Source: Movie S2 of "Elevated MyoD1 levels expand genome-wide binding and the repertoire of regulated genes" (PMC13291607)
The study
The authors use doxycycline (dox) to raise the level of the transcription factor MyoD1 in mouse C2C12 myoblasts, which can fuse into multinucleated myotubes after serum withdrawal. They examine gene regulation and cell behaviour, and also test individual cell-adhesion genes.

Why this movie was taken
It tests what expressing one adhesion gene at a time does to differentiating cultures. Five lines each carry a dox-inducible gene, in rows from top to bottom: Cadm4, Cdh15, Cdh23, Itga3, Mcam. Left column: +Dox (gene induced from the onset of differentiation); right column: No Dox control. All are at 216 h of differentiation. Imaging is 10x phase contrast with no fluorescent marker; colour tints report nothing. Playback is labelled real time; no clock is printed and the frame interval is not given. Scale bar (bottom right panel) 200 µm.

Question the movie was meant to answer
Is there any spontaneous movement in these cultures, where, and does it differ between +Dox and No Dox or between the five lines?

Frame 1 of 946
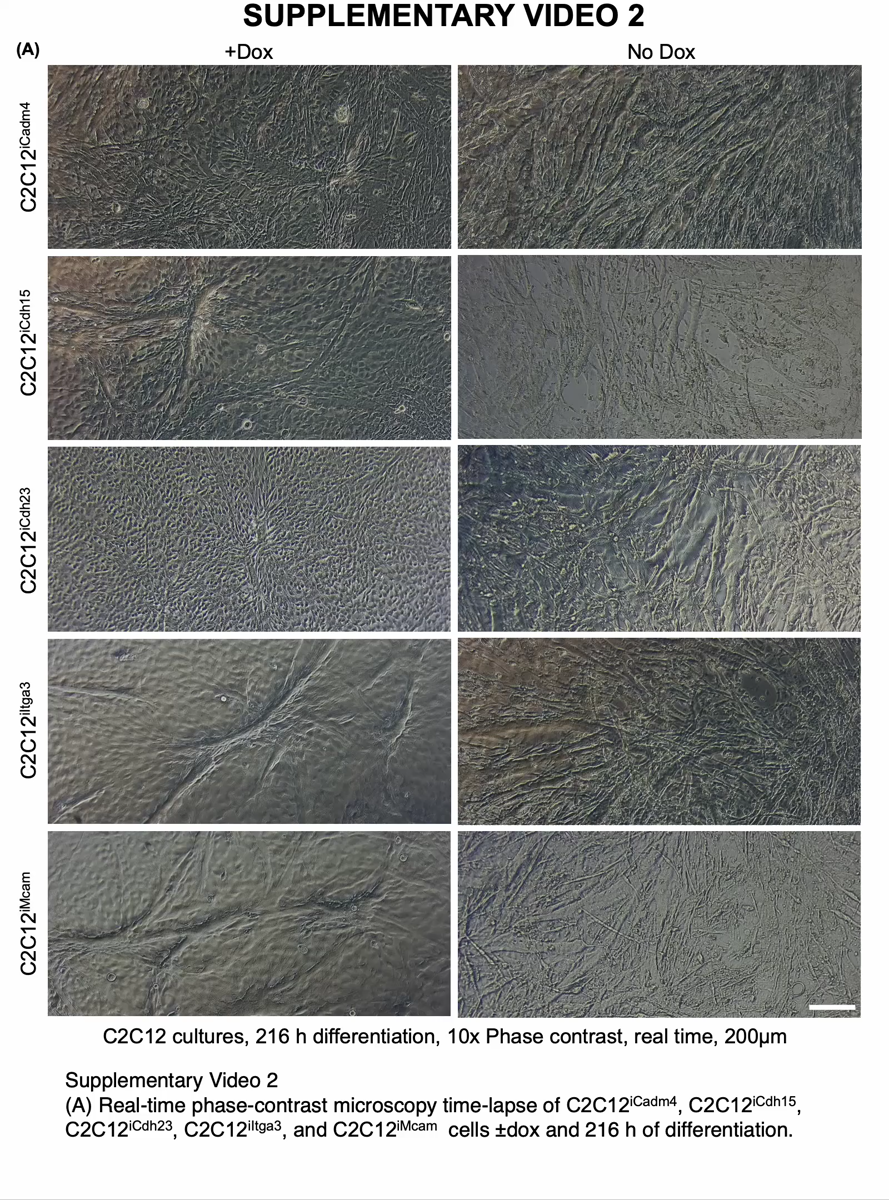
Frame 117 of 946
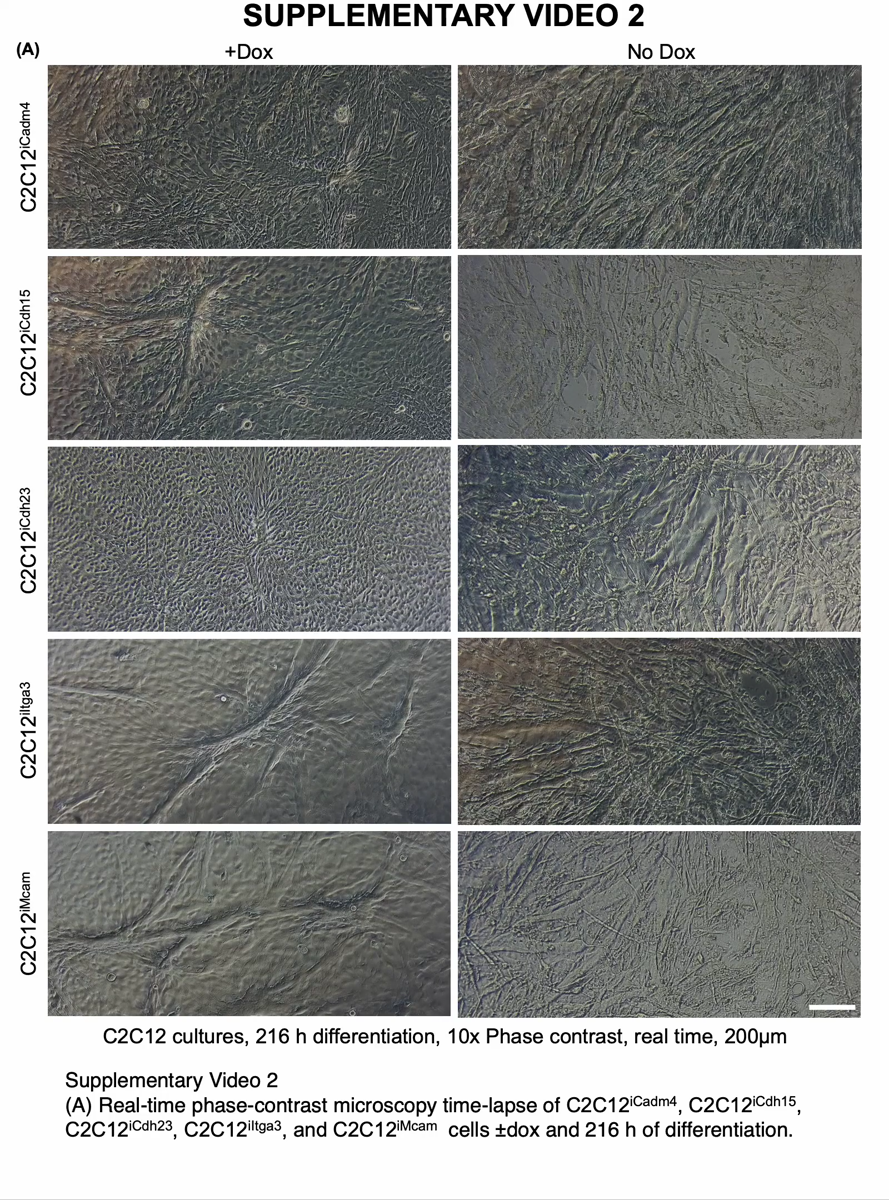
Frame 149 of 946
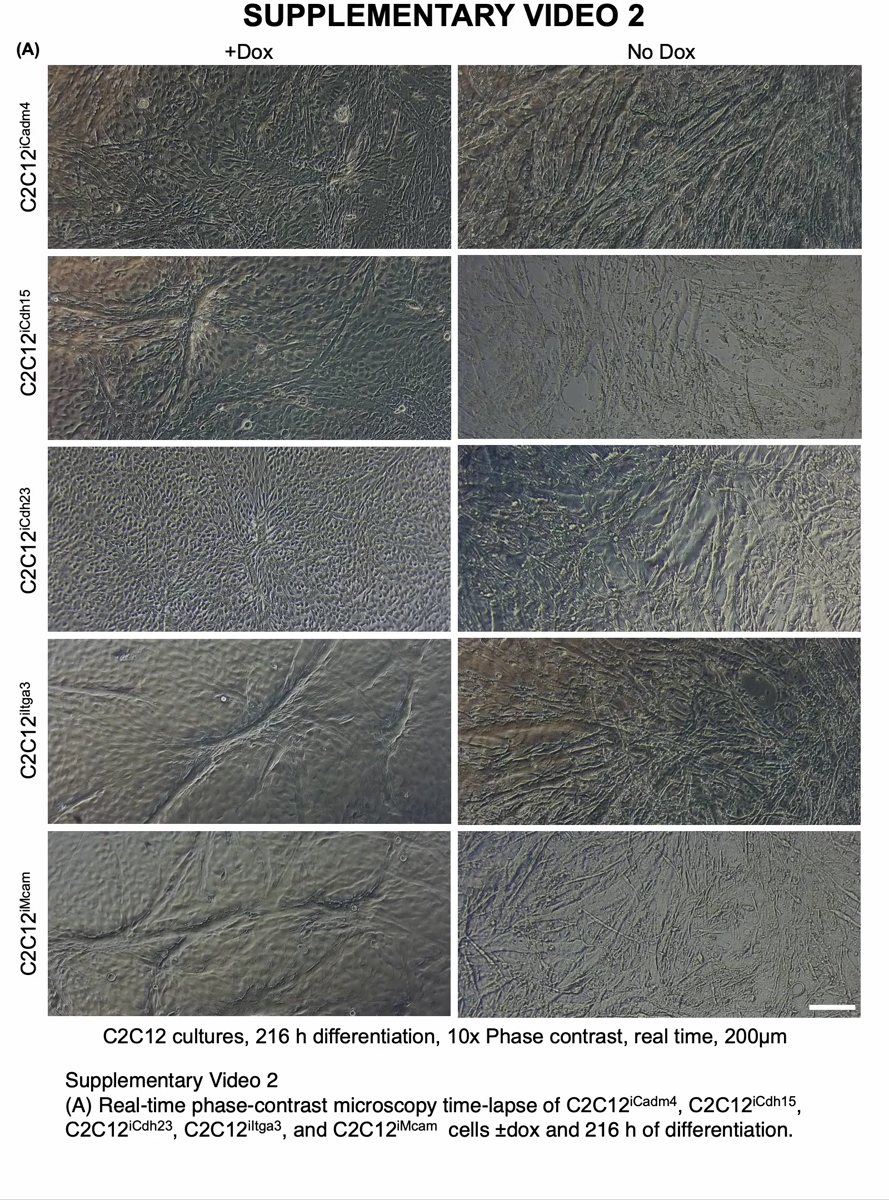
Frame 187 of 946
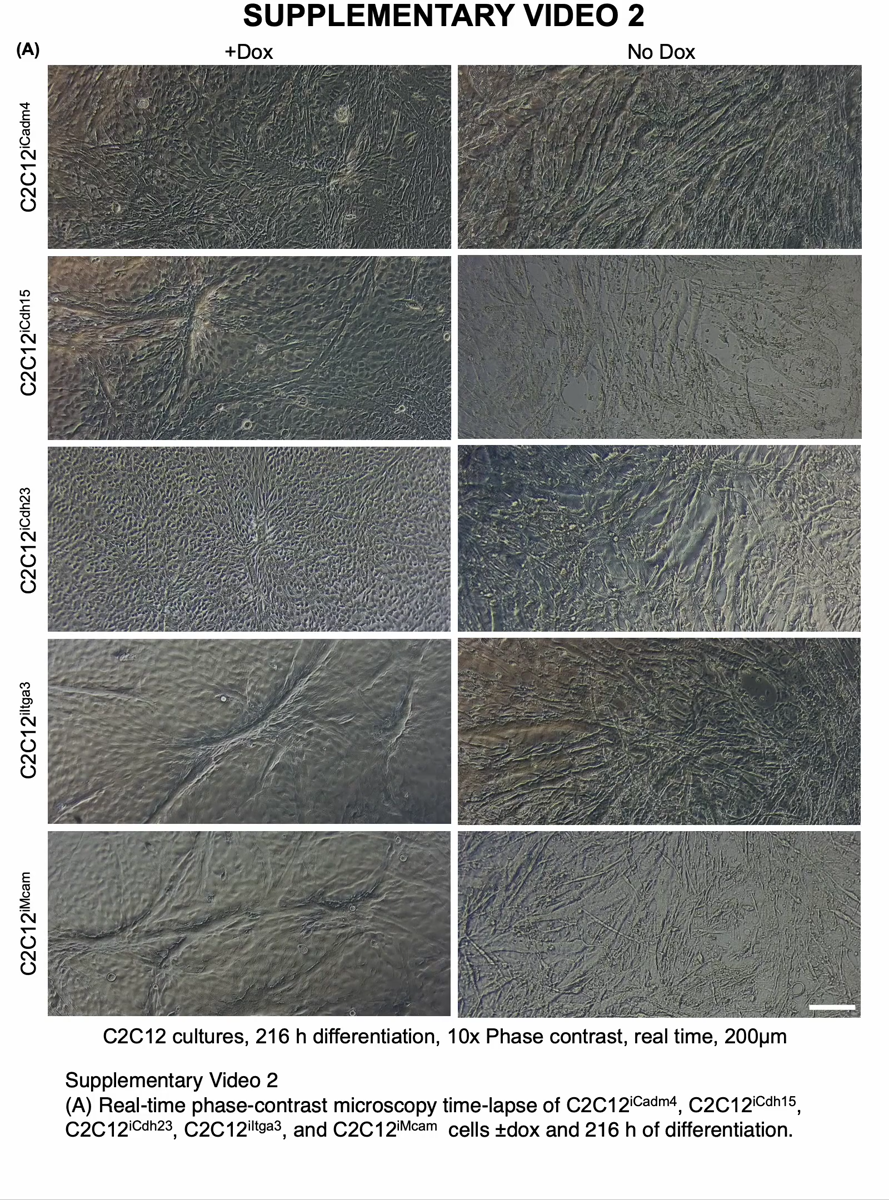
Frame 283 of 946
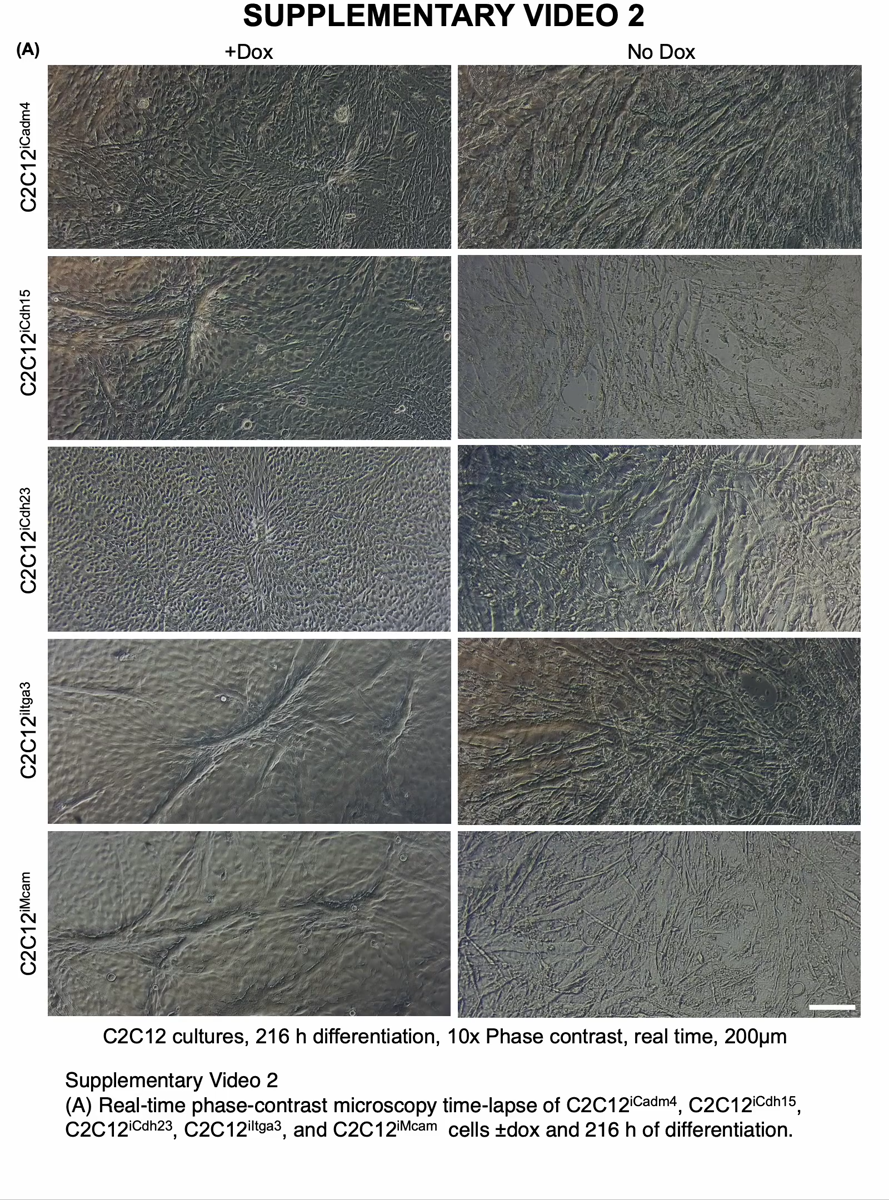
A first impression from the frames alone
Contraction is inversely related to myotube-like appearance: fibre-rich No Dox cultures stay still while mostly short-celled +Dox sheets twitch. Seen: No Dox fields hold many long, aligned, myotube-like fibres and none shortens and recoils. +Dox fields are mostly short or polygonal cells, yet each line has sites that twitch repeatedly. Established: C2C12 myotubes often contract poorly under conventional culture because sarcomeres are poorly assembled. Inference: dox/adhesion induction may separate bulk fibre formation from functional maturation, so that few but excitable bundles form. Morphological scoring alone would rank these cultures the wrong way round for function.

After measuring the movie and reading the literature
Fewer muscle fibres, yet only these cultures twitch
In this movie all five cultures making an added adhesion gene twitch although they look poor in muscle fibres, while all five fibre-rich controls show no repeated twitching; the source paper already reports and quantifies this.

The paper already reports this finding, and the movie cannot test its cause. The filmed fields are unstained, there is one per condition, and the paper's fusion staining is at 96 h while the movie is at 216 h. The first reader's refuting test, staining the filmed fields, therefore remains undone.

What is seen holds up. Repeated twitching occurs in 5 of 5 +Dox fields and 0 of 5 No Dox fields. Moving sites cover 3-18% of +Dox tiles with peaks of 1.0-1.9 px; no No Dox tile passed the threshold. Rhythmic test motion was detectable at 0.2-0.3 px, so control silence means no repeated movement above about a micrometre. Two No Dox fields showed one isolated small event each. Movie S1 repeats the contrast for MyoD1, though full-resolution flow in its No Dox field was noisy.

By eye, No Dox fields are full of long fibres and +Dox fields are mostly sheets with cords or foci, least clearly in Cadm4. My texture measures did not separate the conditions. Active tiles concentrate on high-relief structures in Cdh15, Cdh23, Itga3 and Mcam, but a shift test is significant only in Cdh15 and Mcam, and Cadm4 shows little enrichment. Separate sites are uncorrelated in Cadm4 and Mcam but move together in Cdh23 and Itga3.

The paper supplies replicates: fusion falls to about 0.06-0.36 of control, and most wells of four lines contract. Cdh23 is the exception, with 2 of 9 wells high, so its filmed field is unusual. A few No Dox wells are not zero. No monotonic inverse law follows: Cadm4 and Itga3 lie at opposite ends of fusion and both contract.

The reader's mechanism, better maturation of few bundles, is not supported by the RNA data. Sarcomere and excitation genes fall with Cdh23 or Mcam induction, and many sarcomere markers look lower in the +Dox myotube fraction of the MyoD1 line. The authors favour unfused adhesive cells anchoring myotubes. Slower detachment and mixing support this, but detachment was tested only in the MyoD1 line, and the Cdh23 mixes contract patchily, not at 50%. I give anchoring about 60%. Earlier contraction and detachment in No Dox cultures stays possible, because gaps and debris are visible in some.

The nearest opened outside papers establish poor spontaneous contraction and detachment of C2C12 myotubes. Only descriptive motion maps and site correlations are added here. The finding is sound but not new.

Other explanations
1. The few bundles are better matured or more excitable (first reader). For: C2C12 myotubes usually contract poorly, with poor sarcomeres (PMC4650824). Against: sarcomere and excitation-coupling genes (Tnnt3, Acta1, Ryr1, Cacna1s, Scn4a) fall in bulk iCdh23 and iMcam RNA at 48 h (Fig. S10B), and many sarcomere markers look lower, not higher, in the +Dox myotube fraction of the MyoD1 line (Fig. S9B). Both are RNA; I found no striation, calcium or pacing test. About 20%.
2. A strict inverse law. Against: Cadm4 keeps most fusion (about 0.36 of control) and Itga3 least (about 0.06), yet both contract; pure iCdh23 does not contract at 144 h. Under 5%; only the +Dox/No Dox contrast holds.
3. Doxycycline itself. Against: dox-treated wild-type and HaloNLS cells fuse normally (Fig. S3) and do not contract at 144 h (Fig. 1H). Not shown at 216 h. Under 5%.
4. Field choice or stage motion. Stage motion is excluded as above. Field choice matters for Cdh23: 2 of 9 +Dox wells are high in Fig. 4F and the rest lie near or below 1. About 3% for the overall contrast.
5. No Dox fibres contracted earlier, then detached or were damaged. Gaps and debris are visible in some No Dox fields and C2C12 detachment after contraction is known (PMC6555731). About 10%; one endpoint cannot exclude it, and it overlaps with anchoring.

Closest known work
PMC13291607 (source, opened): the same finding and movie, with staining and replicates. Left as new: only the motion maps and site correlations, which are descriptive.
PMC4650824 (opened): C2C12 myotubes rarely contract spontaneously; optical training induces it. Same: fibres without contraction. Differs: no adhesion gene, no fusion loss.
PMC6555731 (opened): C2C12 myotubes detach after spontaneous contraction; an adhesive, flexible substrate reduces this. Same: anchoring idea. Differs: substrate, not neighbouring cells.
PMC8776910 (not opened; abstract): fibroblast feeders support contractile human myotubes under electrical pacing.

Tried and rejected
Exact looping: no matching lag. Slow drift gave the largest raw displacements in the Cadm4 fields and was removed. Texture coherence as fibre content: does not separate conditions. 'Motion sits on cords' as a general rule: not significant in 3 of 5 fields and weakest in Cadm4. 'Sites beat independently' as a general rule: 2 of 5 only. Movie S1 No Dox at full resolution: 128 tiles passed, 0 at half resolution; treated as noise or a single non-rhythmic change, which is an inference.

